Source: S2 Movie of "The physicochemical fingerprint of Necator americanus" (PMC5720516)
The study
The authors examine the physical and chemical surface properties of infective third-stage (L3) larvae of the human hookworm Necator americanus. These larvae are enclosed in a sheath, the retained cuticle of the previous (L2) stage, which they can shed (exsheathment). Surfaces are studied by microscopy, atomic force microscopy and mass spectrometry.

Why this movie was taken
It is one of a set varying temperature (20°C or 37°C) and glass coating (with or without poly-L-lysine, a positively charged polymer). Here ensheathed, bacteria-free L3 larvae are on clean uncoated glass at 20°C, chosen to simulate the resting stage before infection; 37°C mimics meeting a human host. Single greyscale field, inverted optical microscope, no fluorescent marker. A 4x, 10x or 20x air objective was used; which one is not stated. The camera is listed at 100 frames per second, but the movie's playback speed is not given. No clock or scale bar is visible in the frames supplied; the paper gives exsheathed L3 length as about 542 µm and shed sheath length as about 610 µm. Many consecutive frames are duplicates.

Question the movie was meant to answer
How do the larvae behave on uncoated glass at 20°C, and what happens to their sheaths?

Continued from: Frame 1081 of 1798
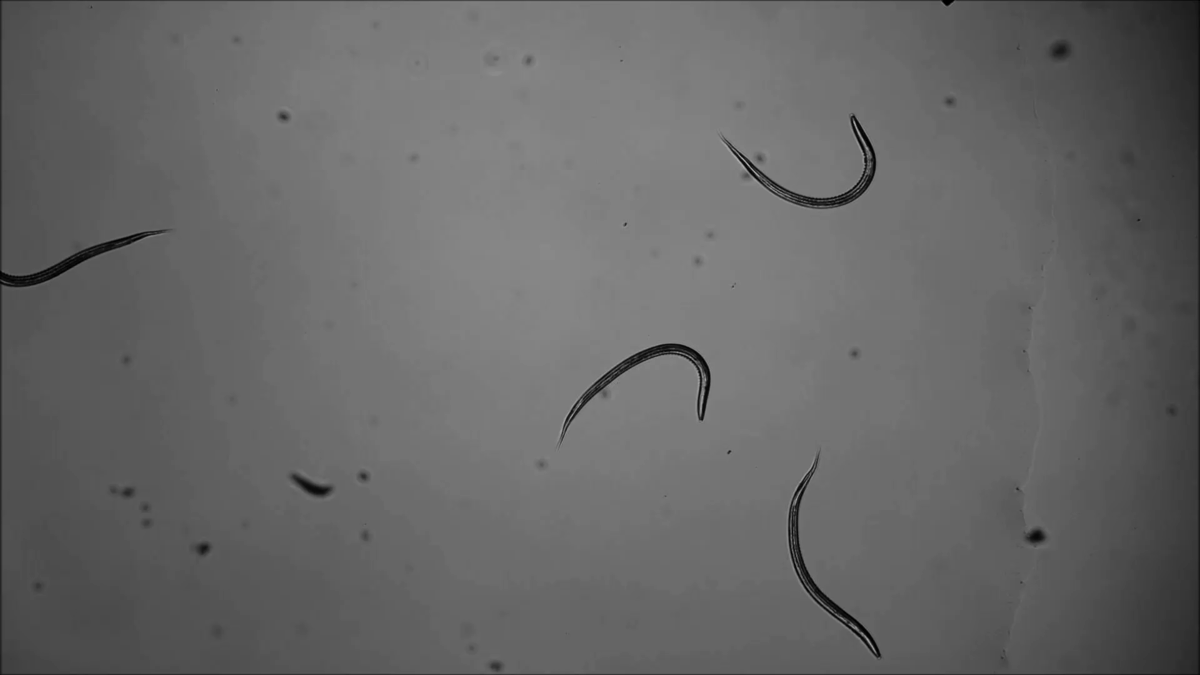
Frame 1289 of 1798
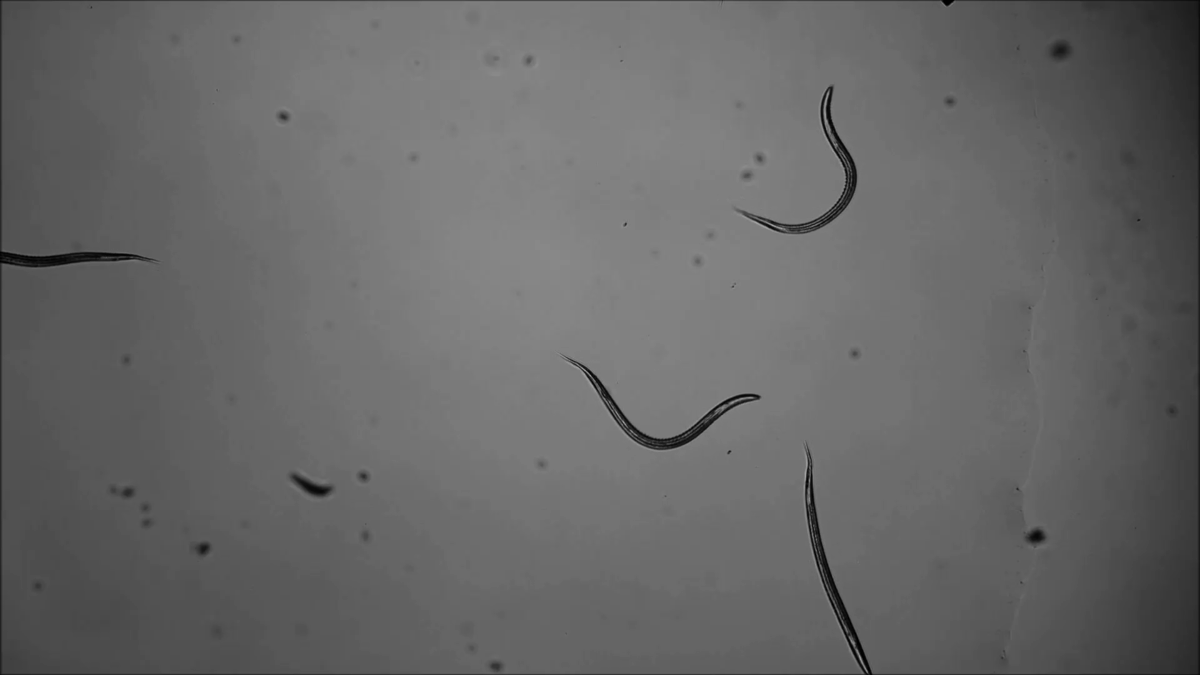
The larvae now divide into steady thrashers and quieter animals, which suggests that each one sets its own activity level. The lower middle larva keeps its slow cycle of roughly 120-130 frames. Its tail now swings sideways with each reversal, so the recruitment of its rear was not a single event. It still gains little ground. The upper larva cycles about every 95-100 frames, switching between opposite whole-body bends without clear progress. Its bends are more even for a time, and its turn pauses, as expected if lopsided bending was steering it.

The lower right larva swings vigorously at first, then settles into shallow bends of the same sign. Its head leaves view mainly because the body straightens, since its tail has barely moved headward. The left larva likewise weakens to small tail swings after an early deep bend. Neural drive may have fallen in both, as in the left larva's earlier reversible pause, but fatigue or weak surface contact cannot be excluded.

The visible sheath tails stay with their larvae, and no cast sheath appears.

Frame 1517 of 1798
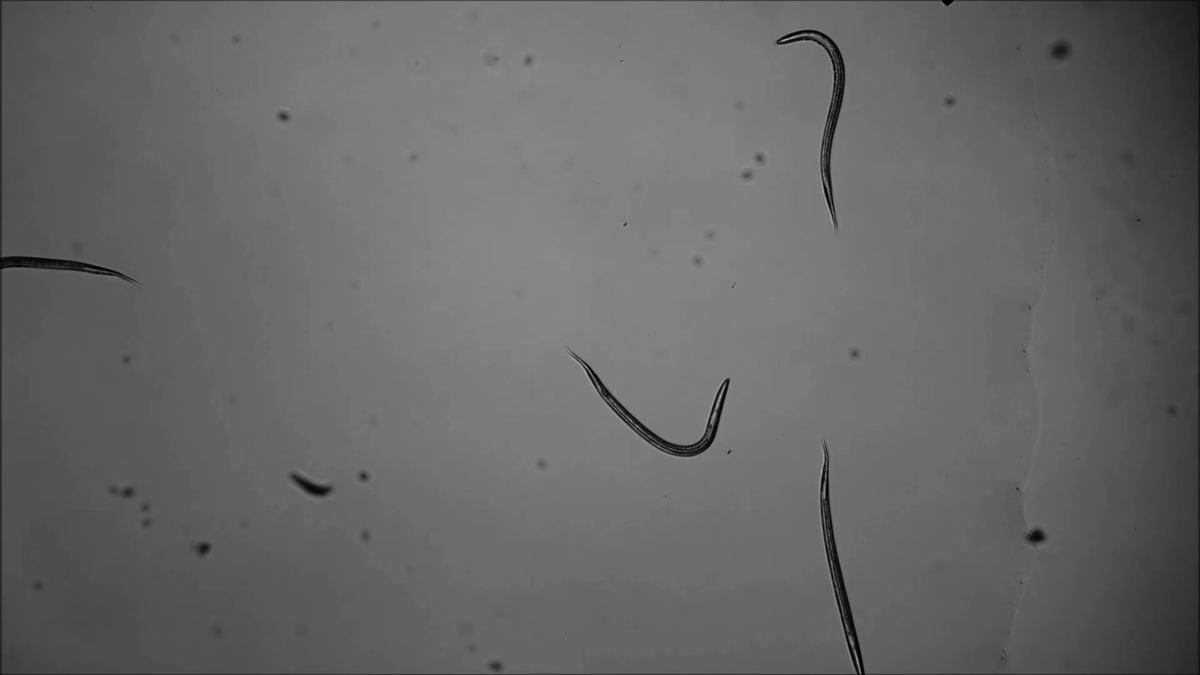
The upper larva now turns sharply and starts to travel. A new head bend dies out before reaching the rear, so the rear keeps its old bend for about 140 frames in all while the head already swings back. The next full bends carry the body round by roughly another 50 degrees, and the animal now lies almost opposite to its starting direction. Its midbody then advances headward by about a fifth to a quarter of a body length. A skipped reversal, leaving one-sided bending, could explain the turn.

The lower middle larva reverses its bend once, returns to the first side, then keeps curvature of the same sign for about 170 frames, longer than its previous full cycle. Its front half gradually folds into a tighter hook while its tail hardly moves. Sustained muscle shortening on one side near the head, with little activity passed rearward, could explain this.

The left larva's tail again swings widely from side to side without clear headward gain, so larvae move between active and quiet states. The lower right larva bends early, then stays almost straight.

Scalloping in the lower middle larva switches to whichever side is concave, extending the evidence for reversible cuticle buckling, probably of the sheath. No visible larva sheds, whether thrashing or quiet.

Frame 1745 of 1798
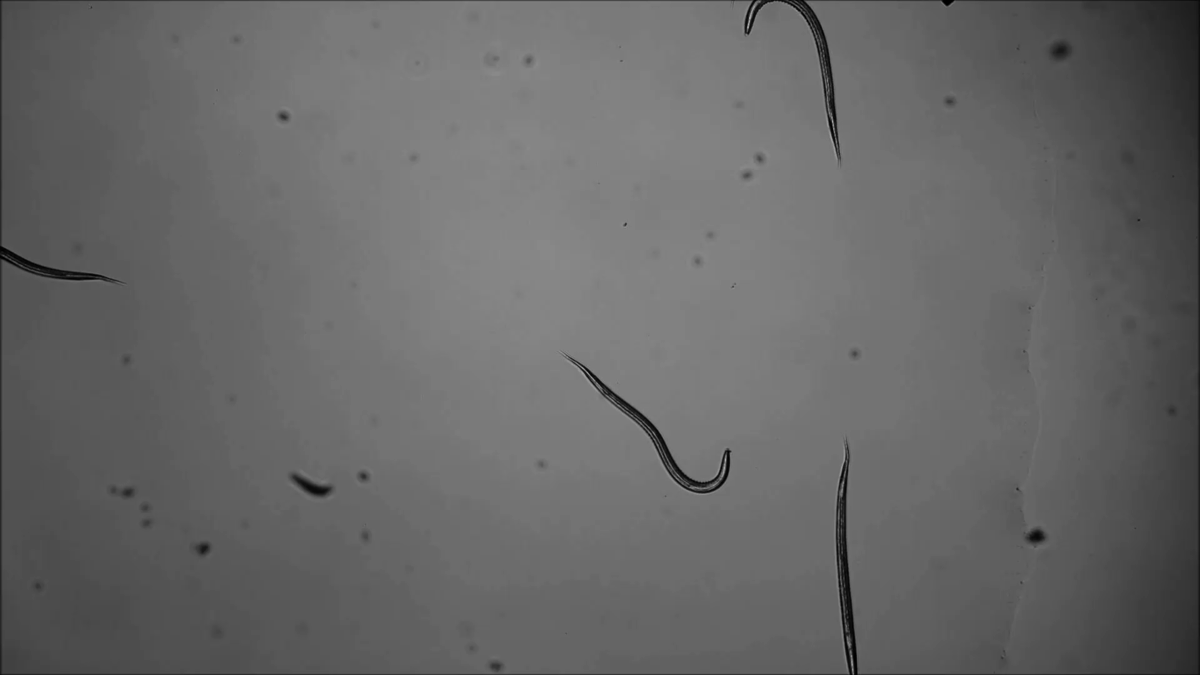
The upper larva keeps travelling headward. Its tail swings from side to side while moving headward by about a quarter of a body length over two cycles of roughly 114 frames. Nearby particles stay put, so the sample was not moved. Its rhythm is no faster than before, so the gain probably reflects better thrust per stroke, through wave shape or contact with the glass.

The lower middle larva ends its long hold: the head recurves into an S, forms the opposite hook, holds that for about 150 frames, then bends back. Counting the earlier hold, this full cycle takes about 370 frames, roughly three times its earlier period, and its tail moves little, as if rhythmic drive has weakened without stopping.

The left larva makes one slow tail swing with a pause at its far side. The lower right larva stays almost straight, pivoting only slightly, which could be passive. The visible tails remain sheathed, and no cast sheath appears.

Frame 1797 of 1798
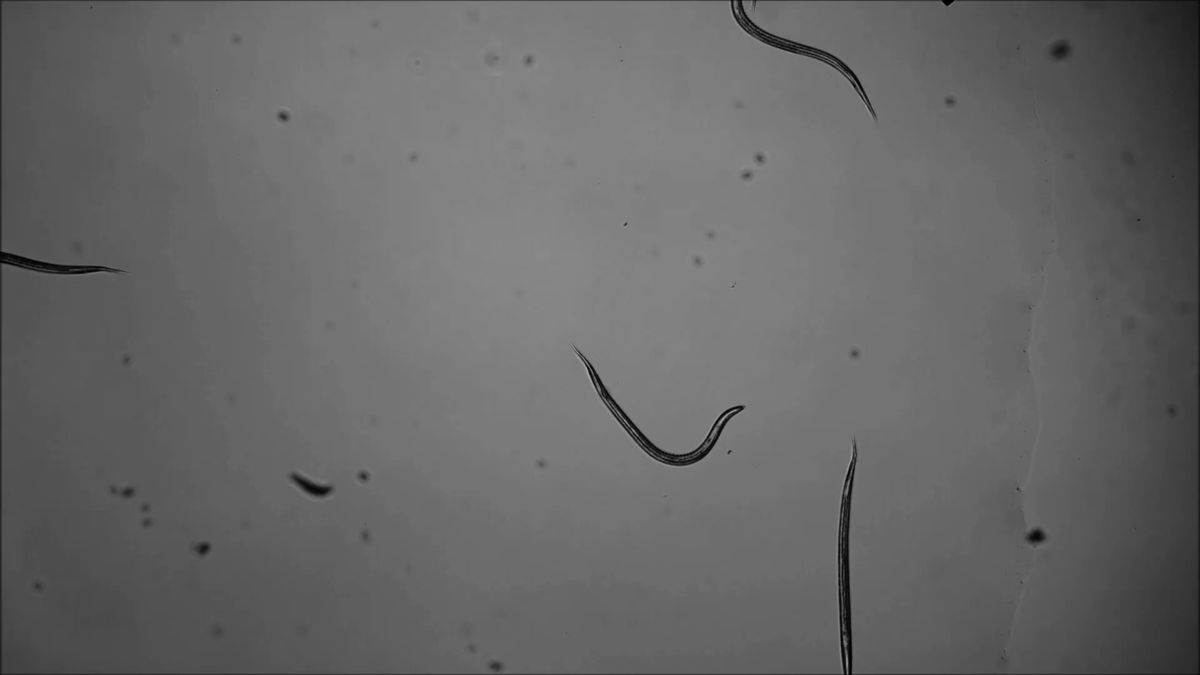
The two active larvae are still sending bends from head to tail as the movie ends. The upper larva curls into a C, recurves its head, and passes the new bend back until its tail swings across. This half-stroke of roughly 50 frames fits its earlier pace. Its tail also ends nearer the head's starting position, probably a further small advance, though different stroke phases make the gain uncertain.

In the lower middle larva, the head hook spreads into the midbody, replacing the old curve, and the head then turns outward into an S. This reversal is faster than in its last cycle, so drive may be recovering. Its tail barely moves, and scalloping again lines the concave side. The left and lower right larvae only tilt slightly, perhaps passively.

Overall, larvae on cool, uncoated glass alternate between thrashing, brief travel and quiet rather than resting uniformly. No shedding was seen, though the edge larva left view. Bending alone therefore did not visibly cause exsheathment here; the effects of warmth or coating need the companion movies.

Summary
These infective hookworm larvae bend by what is probably alternating dorsal and ventral muscle contraction, working against a pressurised body inside a loose retained cuticle. New curvature starts at the head and moves tailward.

By frame 105 two larvae were thrashing, and by frame 333 all five were active, each at its own changing rhythm. The upper larva mostly cycled in 75-125 frames. The lower middle one took about 100-190, then about 370 late on. The left larva slowed from about 75 to 120 before pausing, while the lower right sped up from about 140 to 85. Many strokes slipped, but three larvae travelled. Relative to particles in the sample, the lower right larva moved headward by about three-quarters of a body length, mostly between frames 570 and 965. The left larva crept about half a body length over the movie while turning by roughly 100 degrees. The upper larva first turned almost right round in place, bending longer to one side, then advanced from about frame 1300.

Activity also rose and fell: the left larva paused, resumed by frame 1081 and quietened again, while the lower right larva was nearly straight late on. The visible sheaths stayed with their larvae. The lower right larva's pale head cap shrank to a thin rim by about frame 600 as it became active.

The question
This movie answers the question partly. On uncoated glass at 20°C, the larvae alternate between in-place thrashing, turning, travel and quiet. Frames 105-369 show the thrashing, 597-957 and 1289-1797 the travel, and 1289-1797 the late quiet of some animals. "Resting" is therefore not uniform inactivity.

No exsheathment was seen. The visible larvae kept sheath-like tapered tails, and no cast sheath appeared, from frame 1 to frame 1797. In the companion 37°C movie on uncoated glass, at a similar magnification, pale, crumpled sheath-like casing is obvious, so a cast sheath in view here should have been noticed. By the end, however, only the lower middle larva was wholly in view, and the edge larva was lost by frame 973. Slow shedding could outlast the recording. The movie alone cannot show what temperature or coating contributes, or give real-time rates.

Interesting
1. Larvae sharing one preparation switch independently between activity and quiet. This could reflect internally driven bouts that save stored lipid, though fatigue or disturbance is possible. I am confident of the switching, but not of its cause. Hours of recording from isolated, undisturbed larvae would test for bouts, and lipid staining could test the cost.

2. Similar thrashing sometimes gives travel, sometimes turning and sometimes neither. Waves reaching the tail may help, and one-sided bending goes with turning, but the upper larva thrashed with a free tail for over 1000 frames without progress, so surface contact probably matters too. Confidence is moderate. Tracking midline curvature while imaging the larva-glass gap, across liquid depths and coatings, would separate these.

3. Fine scalloping moves to whichever side is concave. Necator larval sheaths carry clear transverse striations (PMC4746918), so this probably shows the sheath folding reversibly along them as it follows each bend. I am fairly sure of the pattern, but not that it is the sheath rather than the underlying cuticle. High-magnification imaging of the same larvae before and after induced exsheathment would test this.

4. The shrinking head cap suggests that the lower right larva pushed its head forward into slack sheath without opening it. The shortening is clear; the cause is a guess, since stretching of the body could look the same. Tracking the gaps at head and tail together at higher magnification would tell.

